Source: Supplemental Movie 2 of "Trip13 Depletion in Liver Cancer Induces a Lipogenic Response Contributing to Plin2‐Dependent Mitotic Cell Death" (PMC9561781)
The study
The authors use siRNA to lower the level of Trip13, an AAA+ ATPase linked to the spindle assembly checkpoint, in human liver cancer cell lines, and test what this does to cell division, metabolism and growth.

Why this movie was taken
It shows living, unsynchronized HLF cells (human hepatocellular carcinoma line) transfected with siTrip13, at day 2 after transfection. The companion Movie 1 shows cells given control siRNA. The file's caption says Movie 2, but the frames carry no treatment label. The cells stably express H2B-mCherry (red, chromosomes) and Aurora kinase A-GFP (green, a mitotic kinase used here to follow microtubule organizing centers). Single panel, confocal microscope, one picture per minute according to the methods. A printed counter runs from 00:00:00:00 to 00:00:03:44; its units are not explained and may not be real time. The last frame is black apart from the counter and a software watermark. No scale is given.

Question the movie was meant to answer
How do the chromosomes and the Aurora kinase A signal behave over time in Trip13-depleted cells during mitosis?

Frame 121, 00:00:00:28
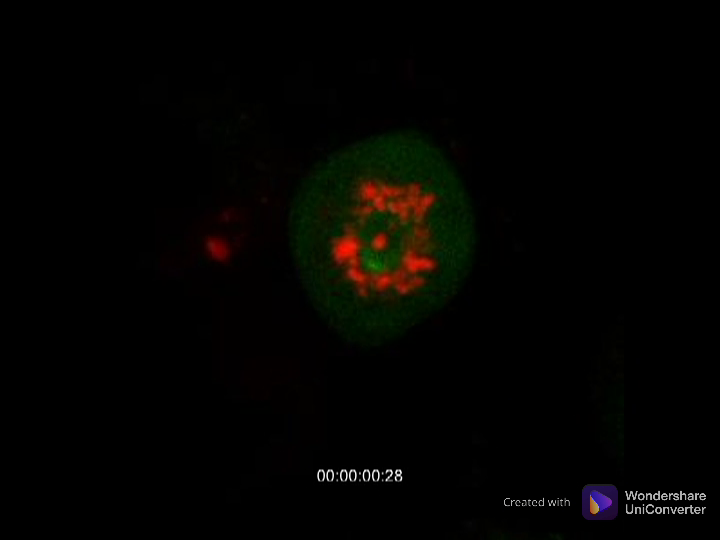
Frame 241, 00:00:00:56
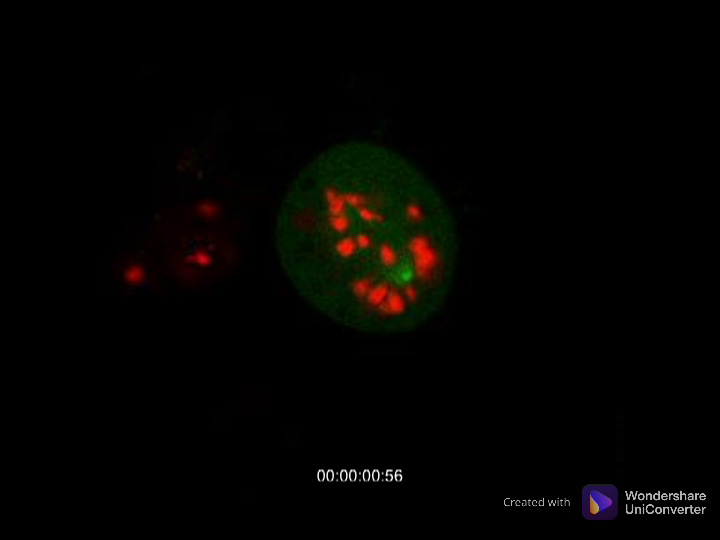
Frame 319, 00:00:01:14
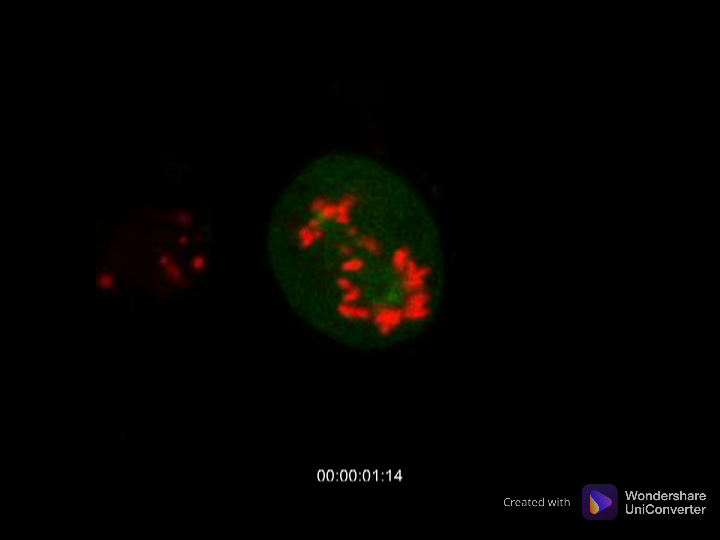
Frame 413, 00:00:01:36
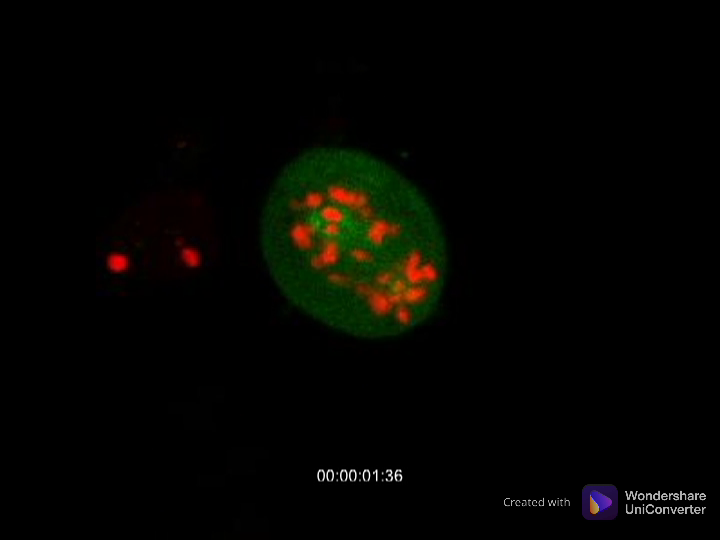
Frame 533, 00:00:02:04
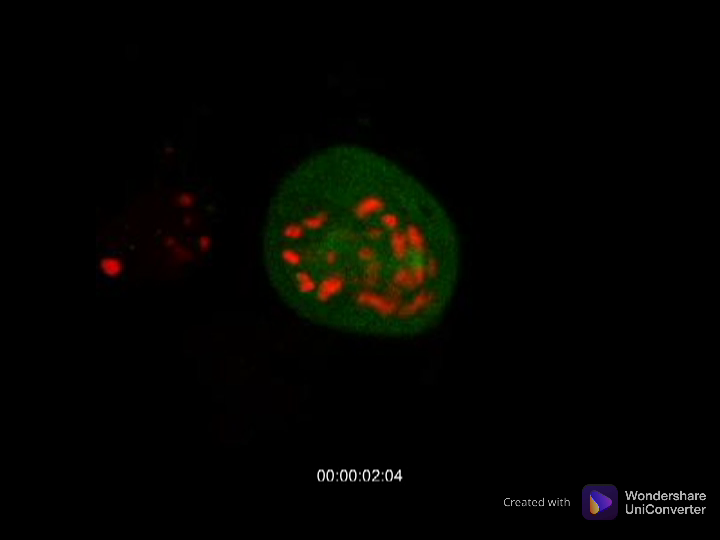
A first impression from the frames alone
Chromosomes form a rosette around each of two separated poles instead of congressing between them. Seen: two Aurora A foci are present at opposite ends, clearest near frame 357. H2B chromosomes cup each focus, including its cortical side, with few between. Established: chromosomes behind poles are typical of failed plus-end transport (for example CENP-E loss) or syntelic attachment, and are usually a minority alongside a plate. Inference: here most chromosomes in the plane appear polar and no plate forms, so the defect may be in congression or attachment correction rather than only in checkpoint timing. The background does not explain why Trip13 loss would do this.

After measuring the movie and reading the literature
Chromosomes ring both spindle poles without lining up
In one filmed liver cancer cell treated to lower Trip13, the chromosomes in the imaged plane surrounded the two ends of the division spindle instead of gathering midway as in the one control cell, and the cell later died without dividing.

The cause of this phenotype cannot be tested here: there is one siTrip13 cell, one plane, and no kinetochore, microtubule, cohesion or droplet marker. What follows is about that cell.

A dividing cell normally gathers its chromosomes midway between two spindle poles. The control cell does so: in 9 of 9 images with both poles detected at least 40% of its chromosome signal lies in the middle 30% of the axis (median 64%), and it divides.

In the siTrip13 cell, chromosomes first form one ring around barely separated Aurora A foci. As the foci part, from about frame 193-207, there is a ring or cup around each. In 41 of 41 two-pole images the middle share stays below 40% (median 11%, maximum 21%), against 19% for an evenly filled cell. In twelve hand-checked frames the signal peaks 20-25 pixels from each pole and is low at the pole. The observation is confirmed.

Several measurements narrow it. The 40% behind the poles is what cell shape alone predicts, so the far side is not preferred. Compared with a simple shell of chromosomes round a long spindle, the midzone deficit is modest (11% v 15%, lower in 33 of 41 images) and absent after frame 470. Fourteen of 179 images are as narrow as the widest control image, so a width test without poles does not settle the matter.

No plate is seen beforehand, groups remix and the cell dies (supplied frames). This argues against anaphase, and against cohesion fatigue, which follows a plate. CENP-E failure alone leaves most chromosomes aligned. Failed biorientation from prometaphase is the best description, inferred rather than shown. Early cohesion loss, as with Sgo1 in hepatoma cells, is a lesser rival.

A general TRIP13 role in congression is unlikely: its degradation leaves congression time normal in DLD-1, and siTrip13 HeLa cells show a plate (Fig 6M). In HLF, lowering ACC, AGPAT2 or Plin2 restores more normal spindles (S4D; Fig 5H-I), which favours the authors' indirect droplet route.

The paper partly contains the result. Fig 2D, 5I and S4D picture long spindles with chromosomes around their ends; aberrations are counted as a class (5H) and the text says "mislocalization". I found no description of polar rosettes in the passages read. What remains is the live sequence and its measurement in one cell: real, but a modest addition.

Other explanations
1. Elongated or bent spindle coated by chromosomes along its length, which a section shows as two end clusters: about 0.35, overlapping with the main account. For: Fig 2D, 5I, S4D; modest shell difference; later single elongated ring. Against: midzone below shell in 33 of 41 images; hollow ring at each focus.
2. Early cohesion loss (Sgo1-like): about 0.12. For: hours in mitosis then death, as in Sgo1-depleted HuH-7. Against: Plin2 or lipid-enzyme co-knockdown would not obviously restore it; chromatids not resolved.
3. Cohesion fatigue as origin: about 0.05; it follows a metaphase plate, none seen here. It may contribute after frame 470.
4. CENP-E-type failure alone: about 0.05; most chromosomes then align, 2-16 polar.
5. Lipid-droplet MTOCs as upstream cause (authors' model): about 0.45, compatible with the main account; supported by Fig 5H, I (gamma-tubulin on droplets). Droplets are not imaged here, and two foci dominate this window.
6. Plate out of plane: about 0.1. Both poles share a plane in 41 images, which should cut any plate perpendicular to them.
7. Real anaphase: about 0.01; groups remix and no division follows.
8. siRNA off-target: cannot be tested; rescue by lipid-gene knockdown argues against, no siRNA-resistant rescue seen in passages read.

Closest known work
Nearest: PMC9561781 (source, opened in passages and figures). Same: siTrip13 HLF cells, elongated spindles with chromosomes around both ends, no plate. Left as new: the live order (one ring, then one ring per pole) and its measurement, in one cell.
PMC6195577 (opened): TRIP13 degradation in DLD-1, normal congression time; opposite.
PMC4385833 (opened): Sgo1 loss in hepatoma cells, prometaphase-like arrest and mitotic death; same fate, other gene.
PMC3149067 (opened): scattering and extra poles after extended metaphase; a plate comes first.
PMC12540731 (opened): CENP-E perturbation, 2-16 polar chromosomes with most aligned; here most in-plane signal is polar.
PMC9101661, PMC5372006 (abstracts only): reviews of polar chromosomes and congression.

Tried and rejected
Checks returned nothing and a check only its start line, probably because peak finding had no threshold; checks are the working versions. Cortical-side preference: rejected (0.40 v 0.40 cell, 0.43 shell). Pole-free width test: inconclusive (14 of 179 siTrip13 images within the control range). Object counting for chromatid separation: dropped, counts of 3-14 depend on merging, focus and falling H2B. CENP-E alone, anaphase and cohesion fatigue as origin judged unlikely. Searches found no closer match in titles and abstracts.

